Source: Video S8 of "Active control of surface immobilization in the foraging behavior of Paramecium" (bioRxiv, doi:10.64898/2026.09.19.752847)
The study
The authors study why and how the freshwater ciliate Paramecium tetraurelia (strain 51) sometimes stays in place on a surface, using behavioural tracking, drugs, mutants, high-speed imaging, particle image velocimetry and flow simulation.

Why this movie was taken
It records fluid motion around cells that came to rest on the glass by themselves, without adhesive, in a bacteria-free solution (4 mM KCl, 1 mM CaCl2, Tris). A companion movie, Video S9, shows cells glued with Cell-Tak in the same solution plus sodium. The medium is seeded with 1 µm polystyrene beads as flow tracers; there is no fluorescent marker. Transmitted light, 20x objective, inverted microscope, viewed from below, with focus near the surface at the cell's anterior end. Single panel, greyscale. The first and last frames appear to show different cells, so several recordings are probably joined; this is not stated. Acquisition was at 92-245 frames per second; playback speed is not given and no clock or scale bar is visible in the frames supplied.

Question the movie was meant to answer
How does the fluid move around a cell resting on the surface, and how does this vary around the cell?

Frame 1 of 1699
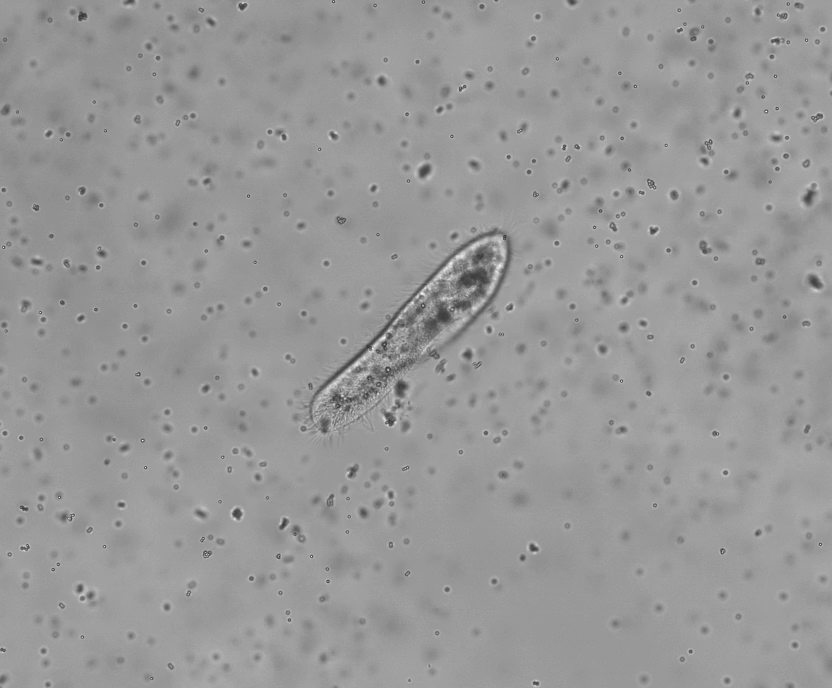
This *Paramecium* is a single cell whose surface carries several thousand motile cilia. In a swimming cell, somatic cilia beat in metachronal waves, driven by axonemal dynein and steered by membrane voltage and Ca2+, and they push water backward so the cell advances. Denser oral cilia draw particles down the oral groove to the cytostome, where food vacuoles form. In *Tetrahymena* sliding on a wall, a cilium touching the wall almost stops beating, and *P. caudatum* seems to do the same (PMC6284593). Held in place, such a cell pumps water past itself instead of swimming. The beads will test where that pumping is strong, and which cilia probably drive it.

The cell appears to rest obliquely on the glass. Cilia and cortex are crisp at the narrower end, probably the anterior, while the broader end's outline is softer, as if it sits higher. Dark bodies in the broader half are probably food vacuoles, so the cell has likely been feeding. Beads and clumps gather beside the indented flank, probably the oral groove, and a few there look smeared or doubled while most distant beads look sharp. That hints at faster flow near the groove, although bead doublets could look similar. One frame cannot establish stillness, ciliary beating or flow direction.

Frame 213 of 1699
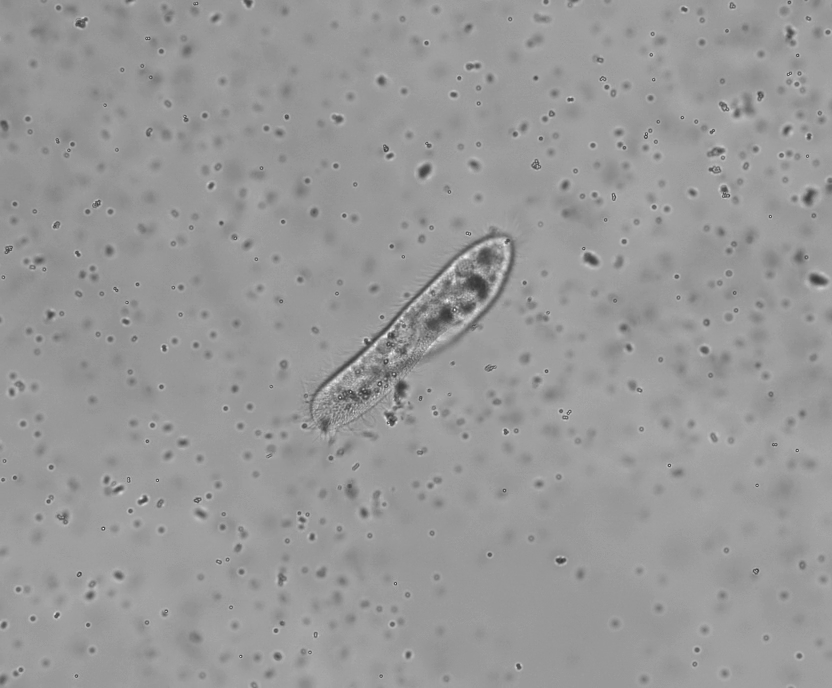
The cell stays in place yet keeps pumping, so ciliary thrust that would carry a free swimmer forward drives water past the body instead. Beads ahead of the narrower end run toward it from in front and from both sides, which supports calling that end the anterior. The fastest outflow leaves the rear half of the presumed oral flank, slanting about 45 degrees outward from the body axis rather than straight back from the tail. A bead clump first seen near the rear of that flank follows this course and slows as it goes. Along the opposite, aboral flank water also moves rearward, but at half a cell length from the body axis it is more than ten times slower than on the oral side.

Oral cilia, with neighbouring somatic cilia, probably drive this one-sided stream, but individual beats cannot be resolved here. The clumps beside the groove barely moved, so they are probably stuck and do not support my earlier hint of fast flow there. The anterior holds position while the rear shifts by about 5% of body width toward the oral flank. The dark vacuole-like bodies move posteriorly, perhaps through cytoplasmic streaming.

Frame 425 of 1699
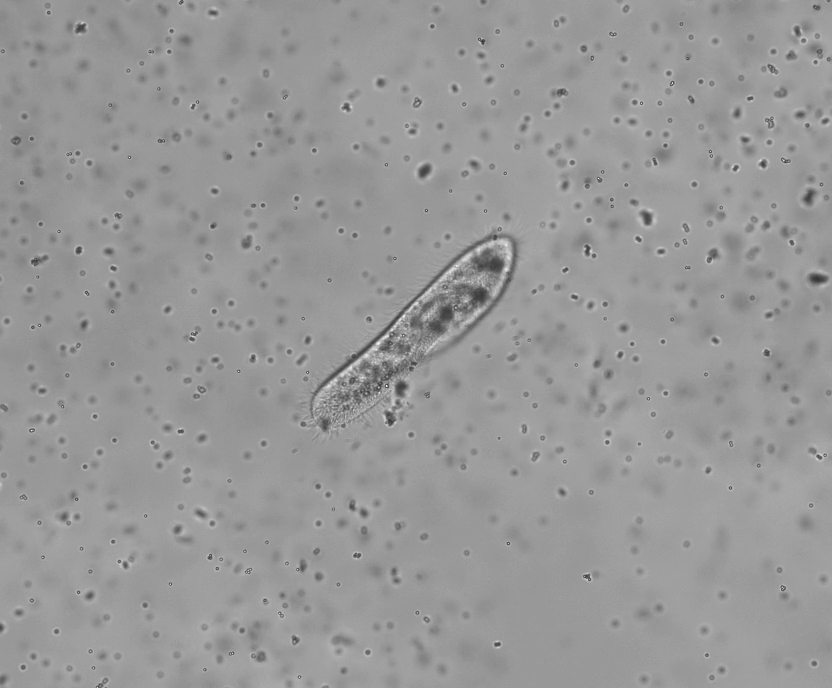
The resting cell keeps up a steady stream, so its pumping is continuous rather than a single burst. Successive bead clusters emerge along the rear oral flank and leave obliquely outward and rearward. One bead doublet loses most of its speed on the way out, and a later clump covers about a third of a cell length while a large clump farther out barely advances. The stream also fans out, with some clumps veering toward the tail and others turning more squarely away from the oral flank. This fits cilia acting as a localized pump, with momentum spreading into the water and draining into the glass. Replacement water arrives at the other end: beads ahead of the anterior converge on it throughout, from in front and from both sides.

The body outline hardly changes while the dark vacuole-like bodies alter their spacing, which favours cytoplasmic streaming over a roll of the cell. Cilia around the anterior bend and change position from one view to the next, so they are not motionless, although their beat cannot be timed. The debris at the anterior and beside the groove stays put despite the pumping, so it is probably attached.

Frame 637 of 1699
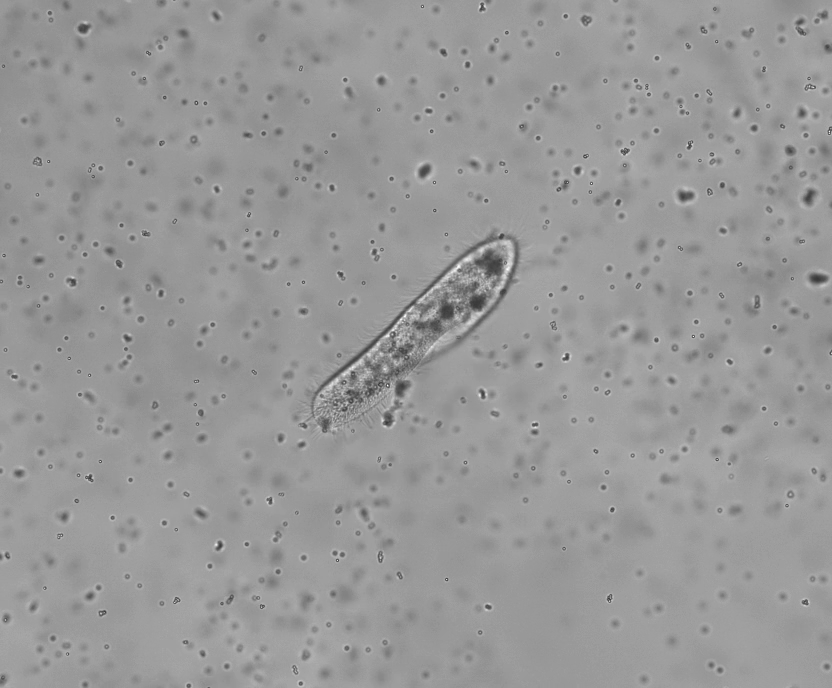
The resting cell keeps its pump running with no visible pause or reversal, so its cilia are probably holding a forward-swimming beat; Ca2+-triggered reversal should disrupt or redirect the stream. Overall flow speed stays within roughly 10% of its average. One bead clump shows the outflow being braked: it leaves on a nearly straight oblique path, covers about half a cell length, and slows roughly threefold as its distance from the cell about doubles. Following one clump is better evidence than comparing different clumps, although its height may still change. A point force in open fluid would give a gentler, inverse-distance decline, so the glass probably absorbs much of the momentum. Many beads show the same steep decline along the stream off the oral flank, whereas water straight behind the tail moves only slowly.

Two large clumps farther downstream do not move at all. They are probably stuck, so they cannot measure slow flow, which weakens my earlier comparison with a barely advancing outer clump. Beads still run in toward the anterior, so intake and outflow continue together. The anterior holds, and the rear moves by only a few percent of body width.

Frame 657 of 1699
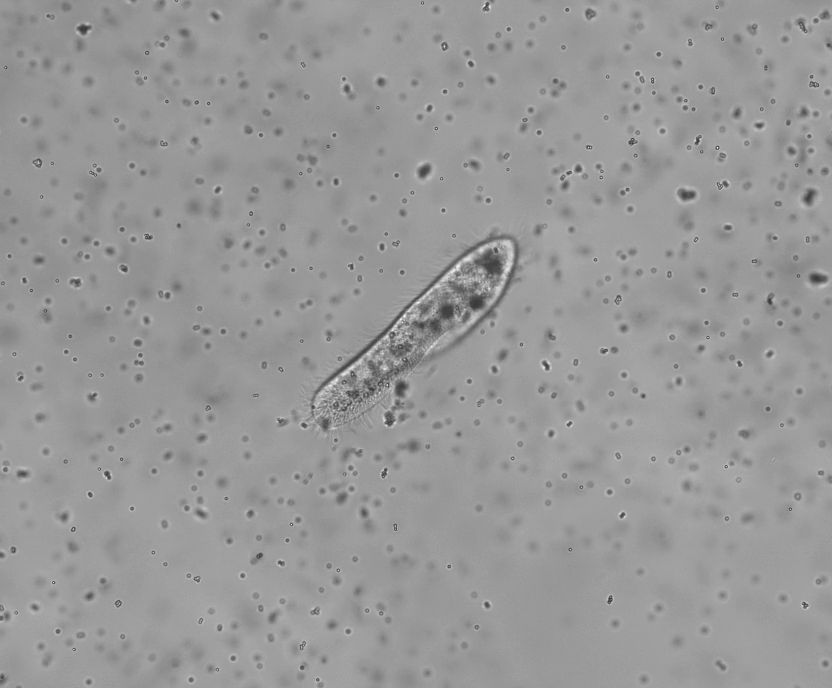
The resting cell draws water toward its anterior, and this short stretch shows the intake bead by bead. Bead clumps converge on that end from the aboral side, from ahead and from the oral side, while beads off the rear oral flank still drift away. Together these show a pump running from front to rear, expected when cilia keep a forward-swimming power stroke but the body cannot advance. An approaching aboral clump speeds up at least twofold, and one close ahead of the tip travels several times faster than one roughly twice as far away, although height above the glass may differ.

Oral cilia probably pull much of this water toward the groove, which would bring a feeding cell bacteria from several directions; I see no bead ingested. The beads' pace is even throughout, varying by less than about 10%, so the pump shows no pulse or pause here. The cell and its attached debris stay put.

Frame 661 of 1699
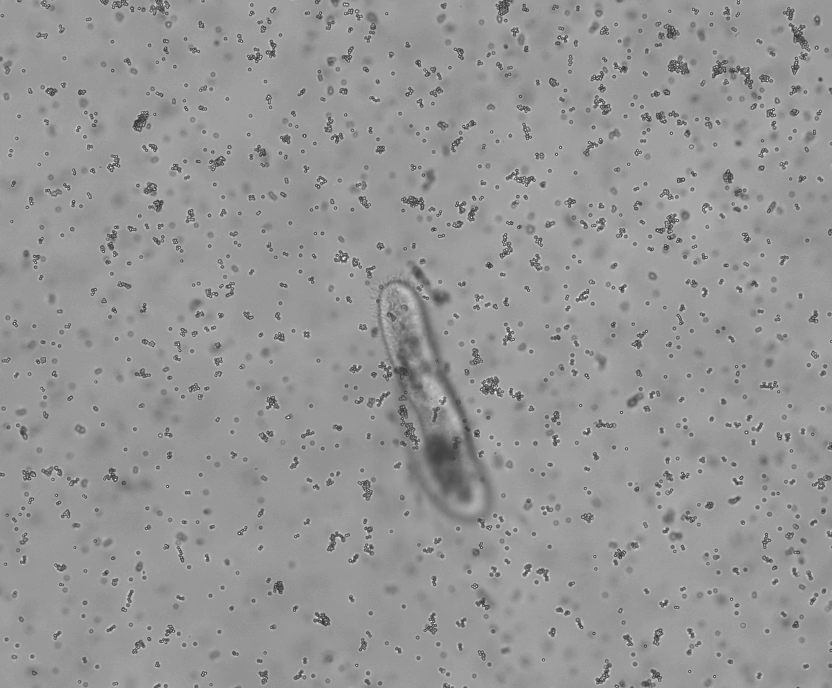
The movie has switched to a second *Paramecium* with different beads around it, so nothing here is a response of the first cell, and the flow described so far belongs to that cell alone. This cell seems to meet the glass with its anterior and hold its posterior higher. Short cilia and cortical texture are sharp at one end, while the other end, with dark masses that are probably food vacuoles, is strongly blurred. The first cell stayed sharper along its length, so it probably lay flatter.

Sharp bead clusters overlie the blurred rear half; viewed from below, they probably lie in the gap between the raised body and the glass. The many equally sharp clusters around it have probably settled, where no-slip at the wall slows flow and sticking is likely. Such a tilt should leave the mid and posterior cilia freer to pump, while anterior cilia touch the surface. Clusters line one mid-body flank, perhaps the oral side, but this view cannot yet show whether this cell drives flow or traps beads there.

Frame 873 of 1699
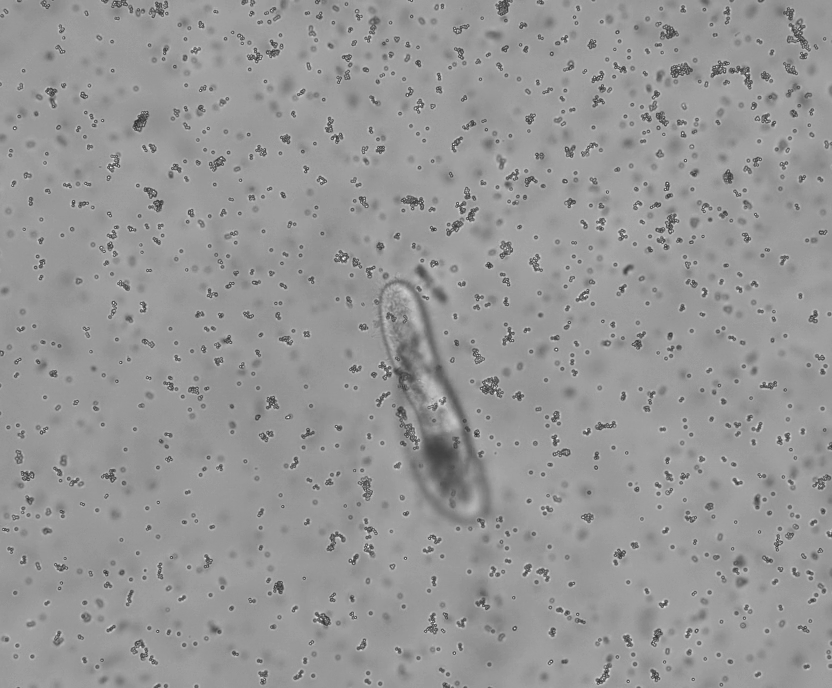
The second cell holds its place while the water around it moves from front to rear, so it too is pumping. Beads ahead of the anterior converge on it. Others leave the bead-lined mid-to-rear flank obliquely outward and rearward, and a further stream runs back behind the tail. A blurred clump well out from the opposite flank travels obliquely rearward and inward, apparently passing over a sharp chain that never moves. It belongs to slower water drawn in from that side, which at equal distance from the body axis runs several times slower than the outflow off the bead-lined flank. The bead-lined flank is therefore probably the oral side, as in the first cell.

Most sharp clusters hold position, including those along the mid-body flank and under the raised rear. That supports settling and sticking, so the flank row does not show active trapping by this cell. Short anterior cilia appear as separate splayed hairs, but they change position from view to view, so they are moving rather than still; brief exposures would freeze beating cilia in this way. The rear outline barely shifts while its dark contents rearrange, probably by cytoplasmic streaming.

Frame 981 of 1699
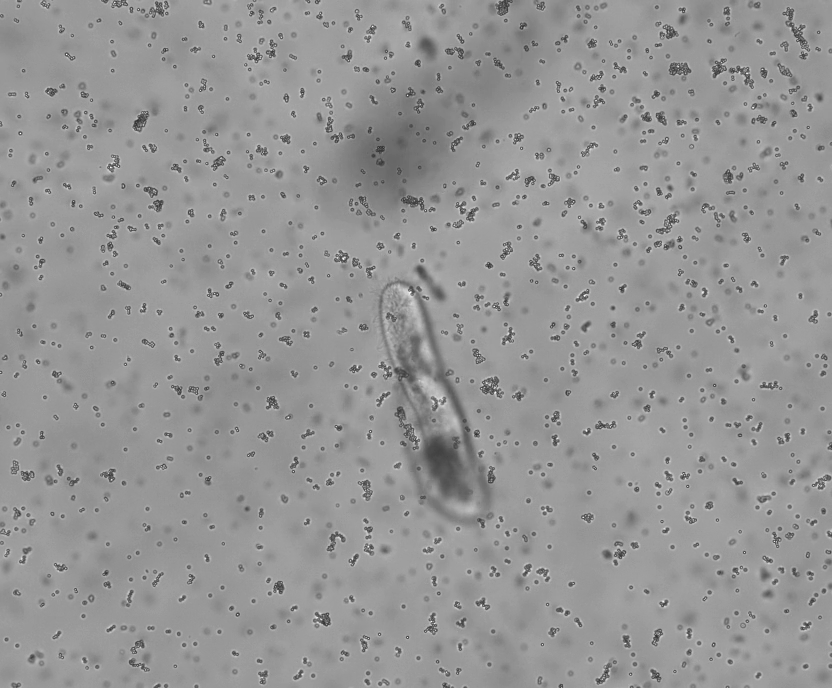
The second cell stays in place and keeps drawing water toward its anterior. Early in the interval, a bead cluster ahead of the tip, off the flank opposite the bead row, is carried obliquely to the tip. It lodges against the anterior shoulder and is still there at the end, so the inflow delivers particles onto the cell or the adjoining glass; ingestion is not shown. A longer bead chain follows, tumbles beside the tip and is gone soon after. Outflow continues off the bead-lined flank and behind the tail. Those streams seem perhaps a quarter slower than at first, although beads at different heights could give the same impression.

A blurred rod beside the anterior holds position although it seems to lie above the glass, so it is probably tethered to the cell or to debris rather than drifting in still water. Anterior cilia again show as separate splayed hairs whose positions change between views, so their earlier fading was not loss and they are still moving.

Near the end a broad, elongated shadow crosses quickly ahead of the cell, probably another *Paramecium* swimming well above focus. Its wake could briefly disturb the beads, so motion there need not reflect the resting cell's pumping.

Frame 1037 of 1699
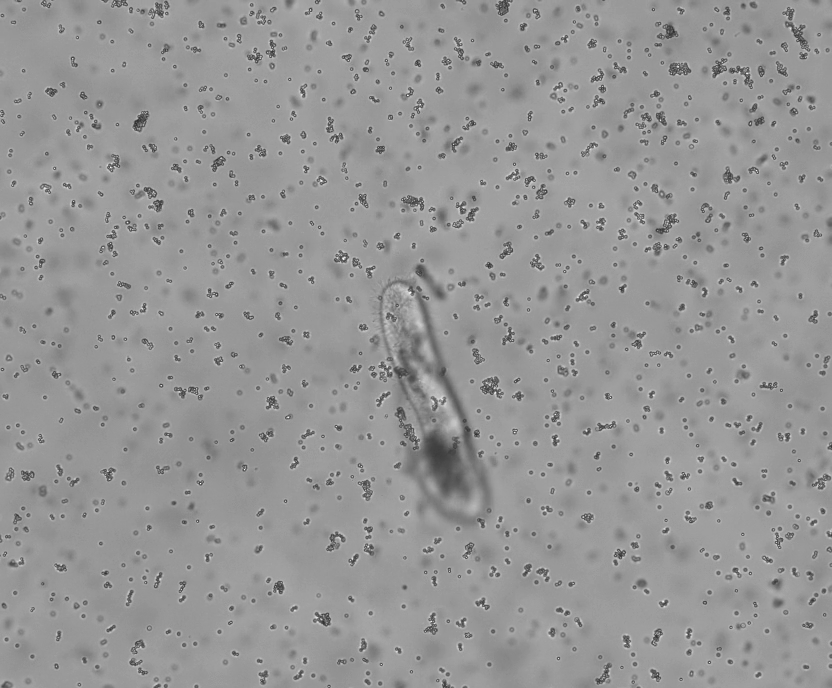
The second cell is pulling water in from at least a cell length ahead. A large, blurred bead clump lying above the glass heads almost straight for the anterior and speeds up about fivefold on the way, with its speed roughly doubling each time its distance from the tip halves. The pull therefore probably comes from cilia on or just behind the anterior, perhaps including the oral field, rather than from a background current. The swimmer's shadow leaves early in the interval, and a second one later crosses far off beside the rear. The clump keeps accelerating after both have gone, so a passing cell's wake is not needed to explain this inflow.

Sharp beads beneath its path do not move, as expected for settled or stuck particles, and the cluster lodged at the anterior shoulder also stays. The rod remains in place as the clump passes close by, strengthening the case that it is tethered. The clump then disappears at the tip, while a blurred mass appears beside the rear half on the bead-lined flank. That may be the clump swept rearward, but I cannot confirm its identity. Anterior cilia still stand out as separate hairs, but they change between views, so they could share in driving the flow.

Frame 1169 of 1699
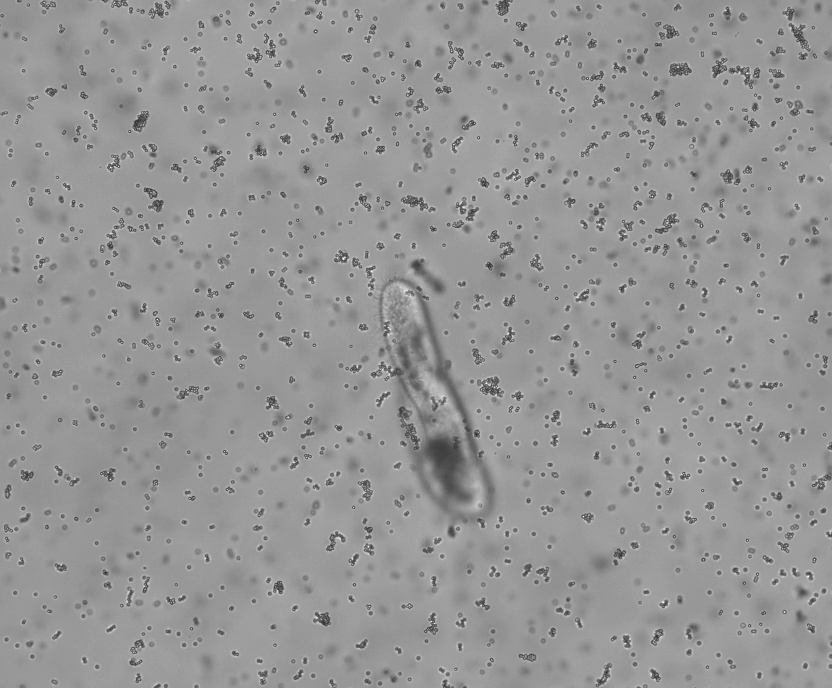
The second cell continues to pump from front to rear, and this interval shows its output bead by bead. The blurred mass beside the rear bead-lined flank is gone early in the interval, so it was passing material. A sharp bead cluster then drifts away behind the posterior, nearly along the body axis, over three successive views. Later, a blurred clump appears to leave more obliquely toward the other flank, covering about a fifth of a cell length in one interval, roughly twice the cluster's step at a similar distance. The stream therefore probably fans out and runs faster above the glass, where wall drag is weaker, although the clump's track rests on only two views. Beads also keep leaving the bead-lined flank on an outward slant, while others still converge on the anterior.

Settled beads around the cell stay put, ruling out stage drift, but the clusters lying under the anterior shift and rearrange, perhaps nudged by cilia. The rod rocks slightly but is not carried off, as expected if it is tethered. The body stays in place with anterior cilia still visible, while dark contents rearrange inside, probably by cytoplasmic streaming.

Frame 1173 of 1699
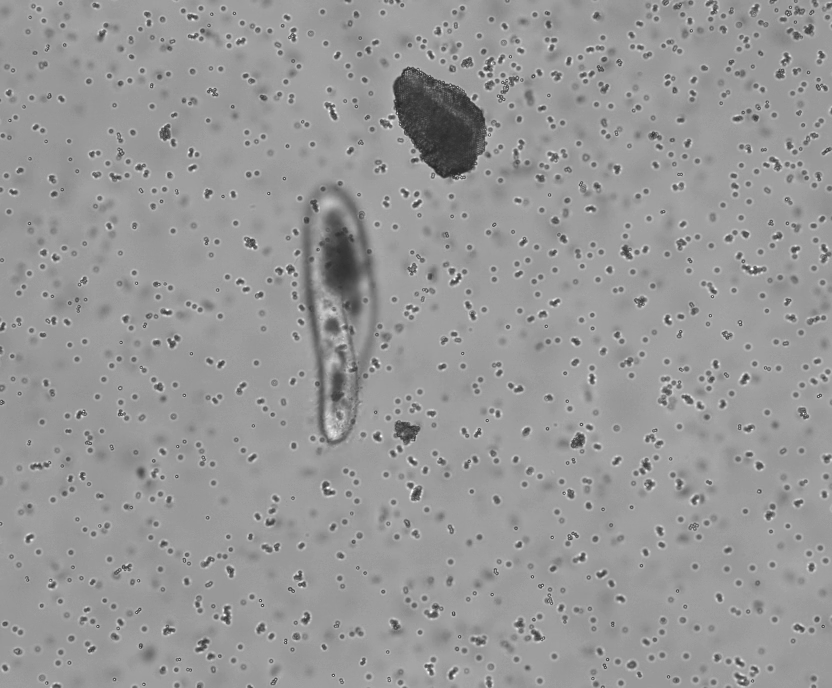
The movie has switched to a third *Paramecium* among different beads, so its posture and surroundings are not a response of the second cell. In the second cell's last view, a dark clump just behind the posterior appears to step about a tenth of a cell length farther away, nearly along the body axis, which adds to the evidence for its outflow.

The new cell seems to adopt the same tilt. Its narrow, probably anterior end shows sharp cortex and fine cilia, while the broad rear, with dark masses that are probably food vacuoles, blurs as if raised. Sharp beads under the rear probably lie in the gap to the glass. One flank bulges out of focus behind the narrow anterior, perhaps marking the oral side.

A bead-studded mass nearly half a cell length long lies behind the posterior, probably a large aggregate. If fixed, it could deflect the outflow. Most beads here are singles or small groups, but one view cannot yet show pumping.

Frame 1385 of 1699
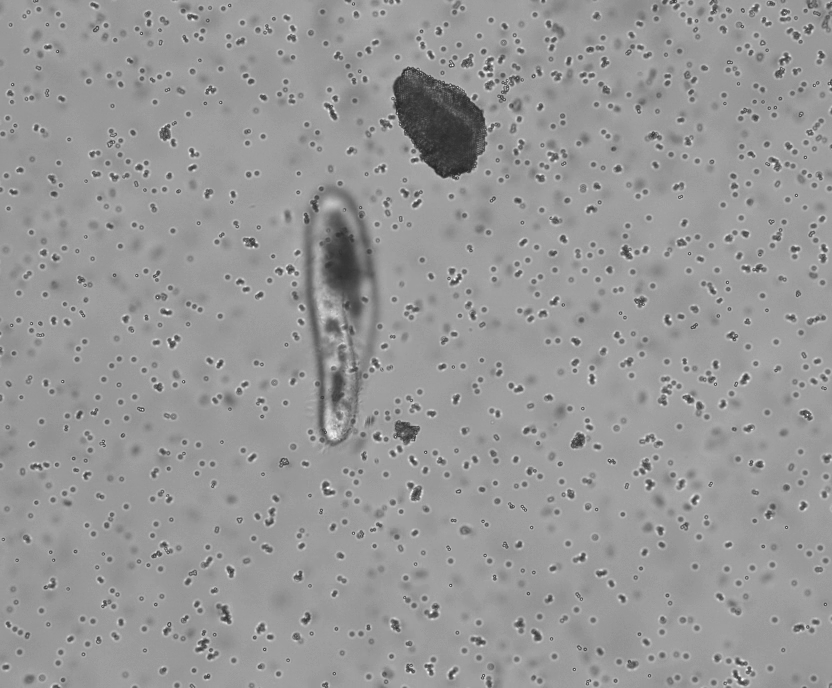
The third cell also stays in place and pumps, with no sign of reversal. Its strongest outflow leaves the bulging flank from mid-body rearward, slanting some 45-60 degrees outward from the body axis, while beads ahead of the anterior converge on it. A loose bead cluster beside the bulging rear flank appears to move rearward and outward by about a fifth of a cell length, then only about half as far in the next view, before I lose it. That repeats the braked outflow off the first cell, though its identity rests on three views. Part of the stream passes between the tail and the large aggregate, which does not move and so is probably stuck. The outward slant already starts well before the aggregate, so deflection is not needed to explain it.

Most dark-centred beads hold position, while many finer-ringed ones are replaced between views, as expected if the mobile tracers lie at a different height from settled ones. The flank opposite the bulge carries only slow rearward flow close to the body.

Splayed cilia stand out on both sides of the anterior, but they change position between views and so are moving. The body outline and attached rear beads barely shift, so the cell keeps its hold.

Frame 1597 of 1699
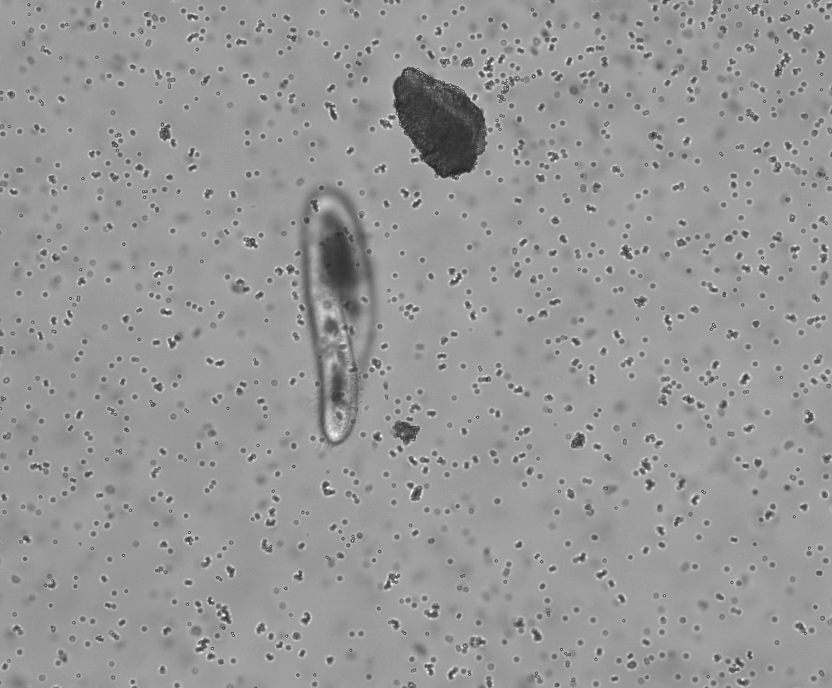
The third cell still pumps in place, and its two flanks differ sharply. About one body width off the flank opposite the bulge, a blurred clump appears to travel rearward from level with the anterior third to level with the rear half, covering over a quarter of a cell length, then bends inward toward the raised rear. Its step size changes little, as expected if it is carried slowly alongside the cell rather than expelled from the pump. Off the bulging flank, at half a cell length from the body axis, water leaves more than ten times faster than on the other side, while beads ahead still converge on the anterior. The bulging side therefore probably bears the oral cilia that do most of the pumping. Flow overall seems perhaps a fifth faster than when this cell first appeared, although bead height could contribute.

Most sharp beads beneath the slow clump stay put, probably because they are stuck.

The anterior tip keeps its place while the blurred rear ends displaced by about 5% of body width toward the flank opposite the bulge. If real, that small sway suggests the cell is held mainly by its anterior and can pivot there as other cilia push. Capture or ingestion of beads is not visible.

